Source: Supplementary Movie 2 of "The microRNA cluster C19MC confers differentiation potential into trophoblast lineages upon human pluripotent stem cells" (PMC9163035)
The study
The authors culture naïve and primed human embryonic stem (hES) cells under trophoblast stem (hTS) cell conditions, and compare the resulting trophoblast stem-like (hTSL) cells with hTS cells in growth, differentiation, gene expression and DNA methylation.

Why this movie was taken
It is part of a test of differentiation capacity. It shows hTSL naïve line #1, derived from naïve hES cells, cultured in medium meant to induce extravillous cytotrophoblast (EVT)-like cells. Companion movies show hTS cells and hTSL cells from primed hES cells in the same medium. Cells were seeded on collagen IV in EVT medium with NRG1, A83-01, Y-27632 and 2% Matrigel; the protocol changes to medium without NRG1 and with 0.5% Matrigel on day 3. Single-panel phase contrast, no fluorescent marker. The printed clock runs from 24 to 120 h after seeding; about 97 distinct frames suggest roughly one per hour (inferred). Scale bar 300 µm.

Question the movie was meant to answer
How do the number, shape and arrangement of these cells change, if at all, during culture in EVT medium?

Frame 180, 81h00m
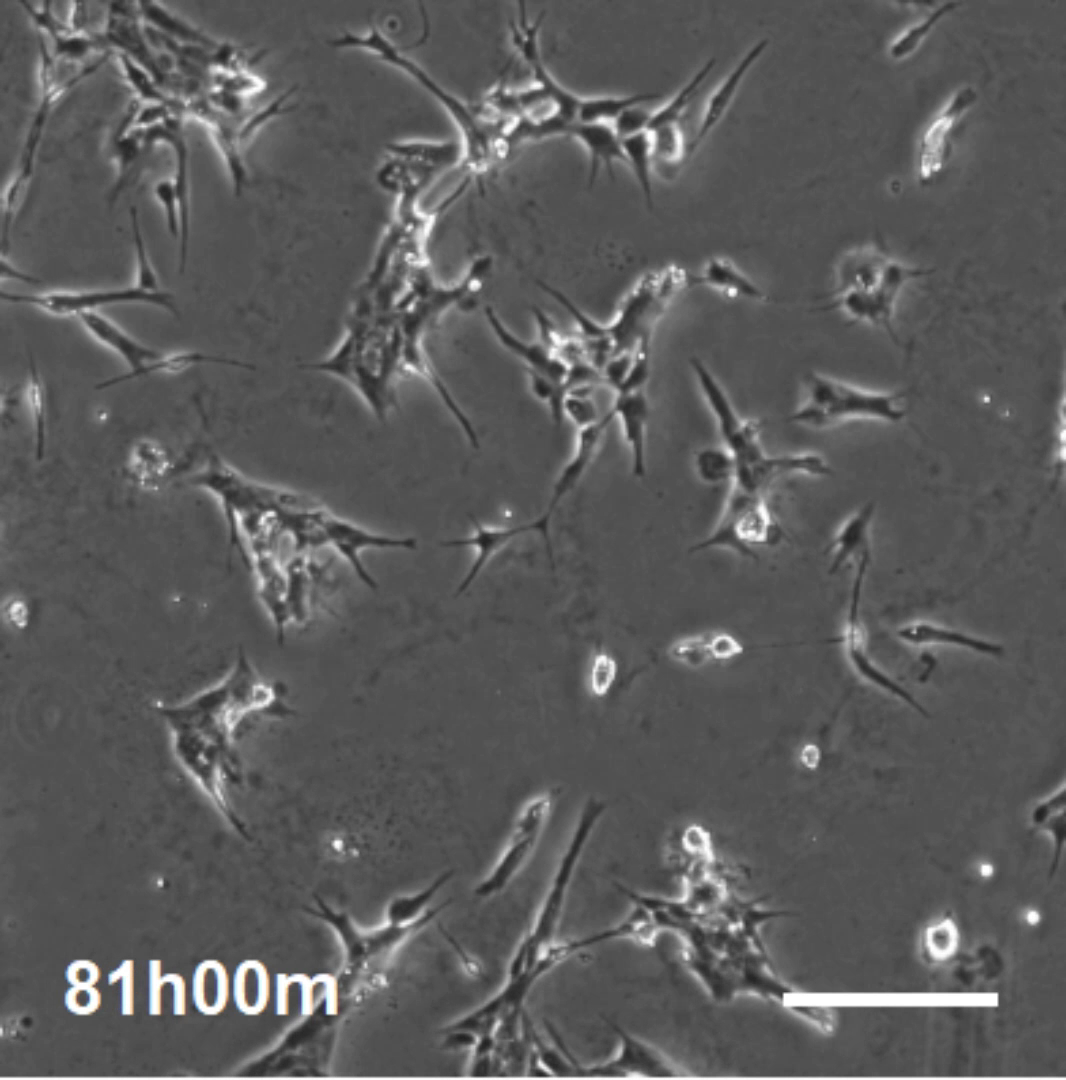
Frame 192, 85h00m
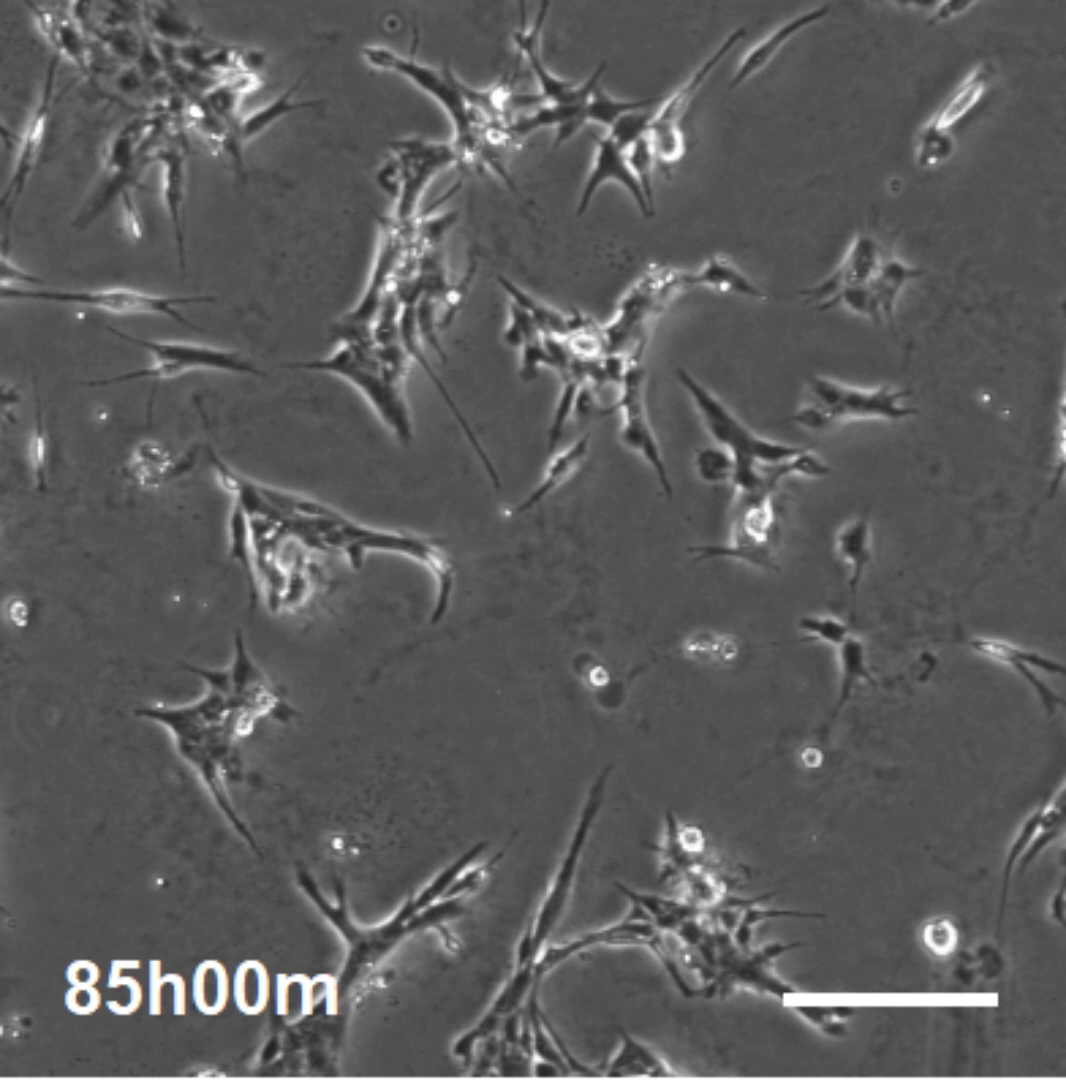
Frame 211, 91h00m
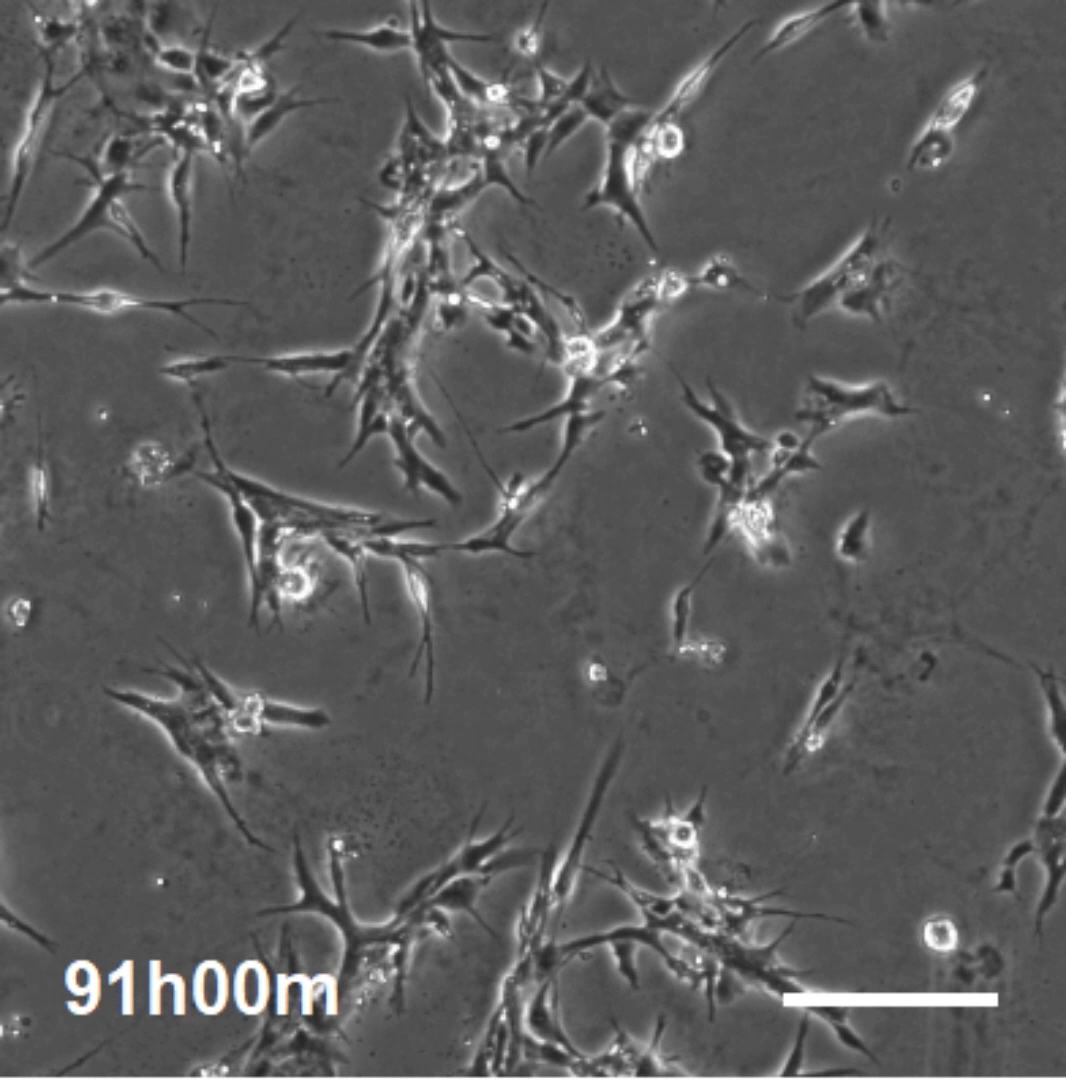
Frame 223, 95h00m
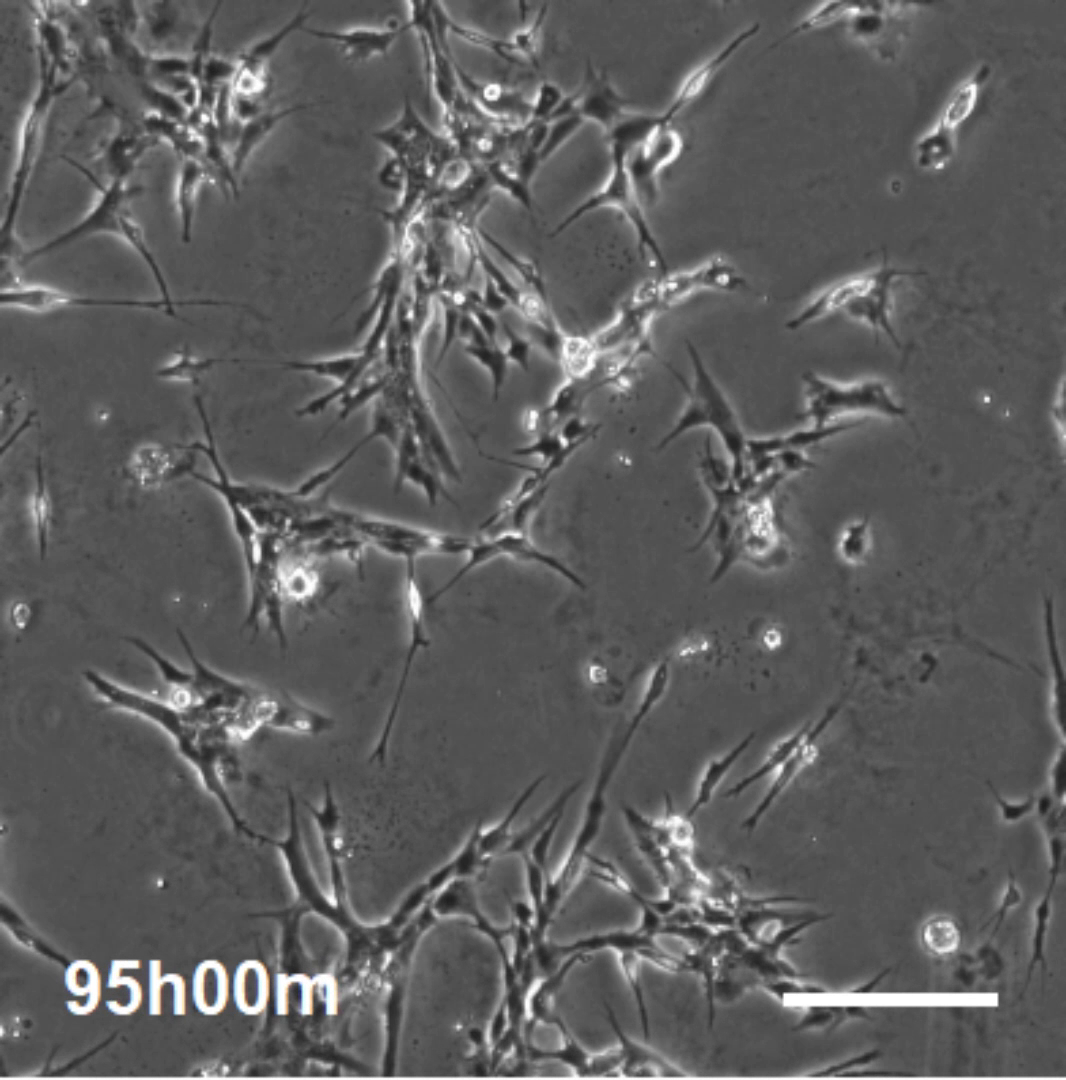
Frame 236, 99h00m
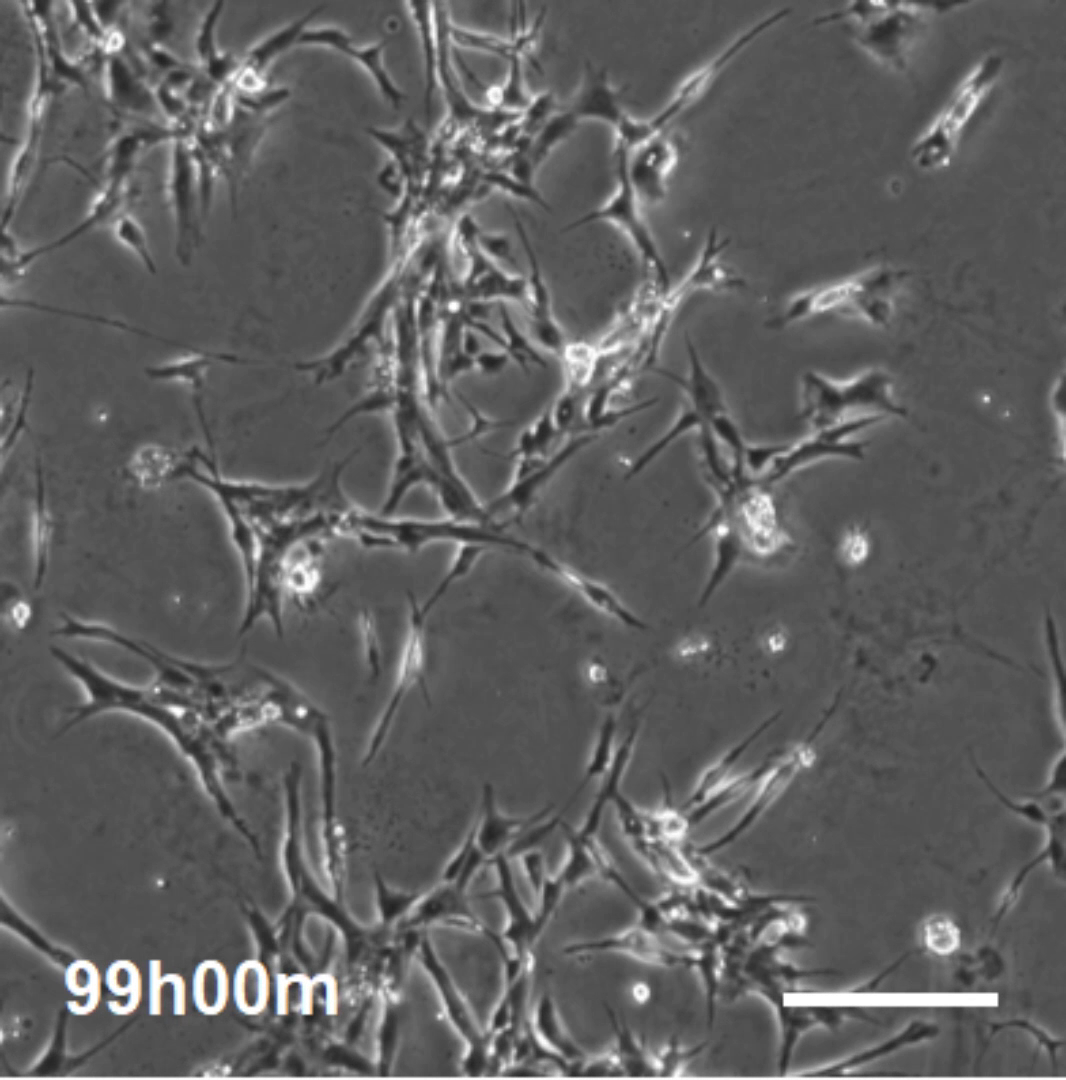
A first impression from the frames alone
Several groups each carry a long-lived refractile, granular hub that neither spreads like its neighbours nor leaves. Frames: a bright ring or ball sits at the central node by about 85 h and stays there to 120 h while spindles come and go around it, changing from ringed to granular. Similar bodies persist under the right star (from about 75 h), in the left-hand group and in the lowest group. Established: mitotic rounding lasts an hour or so, so these are not ordinary mitoses. Inference: they could be piled progenitor cells, vacuolated or syncytiotrophoblast-like cells, or dying cells held by neighbours. The notes treat bright bodies mostly as mitotic or failing and do not explain why several groups have one at a node.

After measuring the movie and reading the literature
Bright round bodies persist but fates differ
Among cells turning into invasive placental cells, 13 bright rounded bodies stayed for about a day or longer, but they came to different ends: five stayed, four looked shrunken or dying, three appeared to spread out, and one was lost from view.

Viability, lineage and nucleus number of these bodies cannot be tested: the movie is unlabelled phase contrast. What follows is about position, shape and fate.

Naive-derived trophoblast stem-like cells in EVT medium become spindles that link into groups. The first reader reported bright granular hubs at four group nodes. I followed each through all hourly images. Three of the four are still bright at 120 h. The right one is not: rounded at 52-57 h, it spread, rounded again by 78 h, became granular, and by 114 h gave way to a broad flat cell. The lower body is a seeded cell still round at 30 h and met by neighbours at about 58 h. The central one appears at 85 h and later shows two profiles. The left one may be a piled edge.

To count instead of choosing, I sorted all 27 long bright tracks. They are 23 objects, 13 of them rounded bodies. Five stay large to the end, four become small and dying-looking, three appear to spread, and one is lost in a pile. Only two flatten into large thin cells. Sorting was by eye.

Ordinary mitosis is excluded for the bodies that can be followed clearly. Debris explains some bodies. A lysed cell became nearly frozen (5 h texture correlation 0.91-0.96), against 0.53-0.71 for the central, right and lower bodies; but the left body (0.87) and a round isolated cell (0.79) lie closer to it, so texture alone does not prove life. That isolated cell stayed bright from 39 to 120 h, so no group is needed.

Across the 13, placement at dense sites or network nodes is not clearly different from random cell pixels (percentiles 0.41 and 0.57). The four named hubs do lie nearer nodes (mean 0.82), but they were selected that way, and the node measure lacks a positive control.

The hTS movie has similar long-lived bright spots and one enlarging ring; the primed movie has only isolated, mostly dead-looking ones. Secure flattening was seen in neither.

The best reading is a mixture of poorly spread cells, small piles and failing cells. The source paper prints the field without comment. Its Supplementary Fig. 2b shows strong syncytiotrophoblast genes in bulk EVT-like cultures (CGB3 13.7 against 15.0 in ST-like cells), so an ST-like subset is possible, but bulk RNA cannot assign it to these bodies. PMC10176266 already reports mixed EVT-like and STB-like outcomes without Matrigel. What is left as new is modest: two candidate round-to-flat sequences in one movie, one of which may be a neighbour exposed as the granular body broke up.

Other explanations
Successive ordinary mitoses: against it, right, low and isolated bodies are continuous for tens of hours at hourly sampling; not tested to that standard for all 13. 0.03.
Mostly dead or dying cells held by neighbours: for, 4 of 13 shrink to small bright bodies, the left body's texture is nearly static (0.87); against, 3 of 13 appear to spread and the ball enlarges. 0.15.
Syncytiotrophoblast-like or vacuolated cells for most bodies: for, bulk EVT-hTSL-naive RNA in Supplementary Fig. 2b is high in CGB3 (13.7 against 4.3 in hTSL-naive and 15.0 in ST-hTSL-naive, log2 TPM+1), CGA (15.6) and SDC1 (8.6), and similar in EVT-hTS; ST-like cells are rounded or granular in Fig. 5i. Against, bulk RNA cannot say which cells express these genes; 91.2% are HLA-G positive; A83-01 opposed fusion in PMC10176266. 0.15, and it could hold for a subset within the favoured mixture.
Progenitor piles that organise groups: two profiles in the central body and the node closeness of the 4 named hubs are for it; no clear enrichment over 13 and late appearance of central and left are against. 0.05.
Entosis: the two profiles are only suggestive, and Y-27632 in the medium should oppose it. 0.02.

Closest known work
Nearest: PMC10176266 (passages opened). It states that the Okae EVT protocol without Matrigel gives EVT-like and STB-like cells, and that its own EVT cultures mix colony and single-cell EVTs. Same: mixed outcomes in hTSC cultures. Left over: the hourly residence and fates of 13 bright bodies, which is descriptive.
PMC9163035 (source, passages and figures opened): same field, bodies not described.
PMC7062471 (passages opened): naive hTSC to EVT, about 90% HLA-G positive; no such bodies in the passages read.
PMC13293087 (passages opened): EVT capacity varies by line; STB as floating spheroids, not bodies within EVT groups.
PMC10861538 (passages opened): spindle EVT time course; nothing on these bodies in the passages read.
PMC5505699, PMC4329815 (search abstracts only): entosis and vacuolising death in other cells.

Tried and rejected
Splices and drift: none that matter. One common class of hub: rejected, differing origins and ends. First loose tracker linked edges and was dropped; a check included bottom-border padding, removed in a check. The placement test of a check (cover 0.52 against 0.52) was diluted by 10 of 23 non-bodies and only measured density; replaced by a check. Equating changing texture with life: not kept as proof, because the left body and the ball lie near the lysed control. Diameters include halo and jump with focus. Searches on entosis, vacuoles, fusion time-lapse and fluid-filled vesicles gave no match.

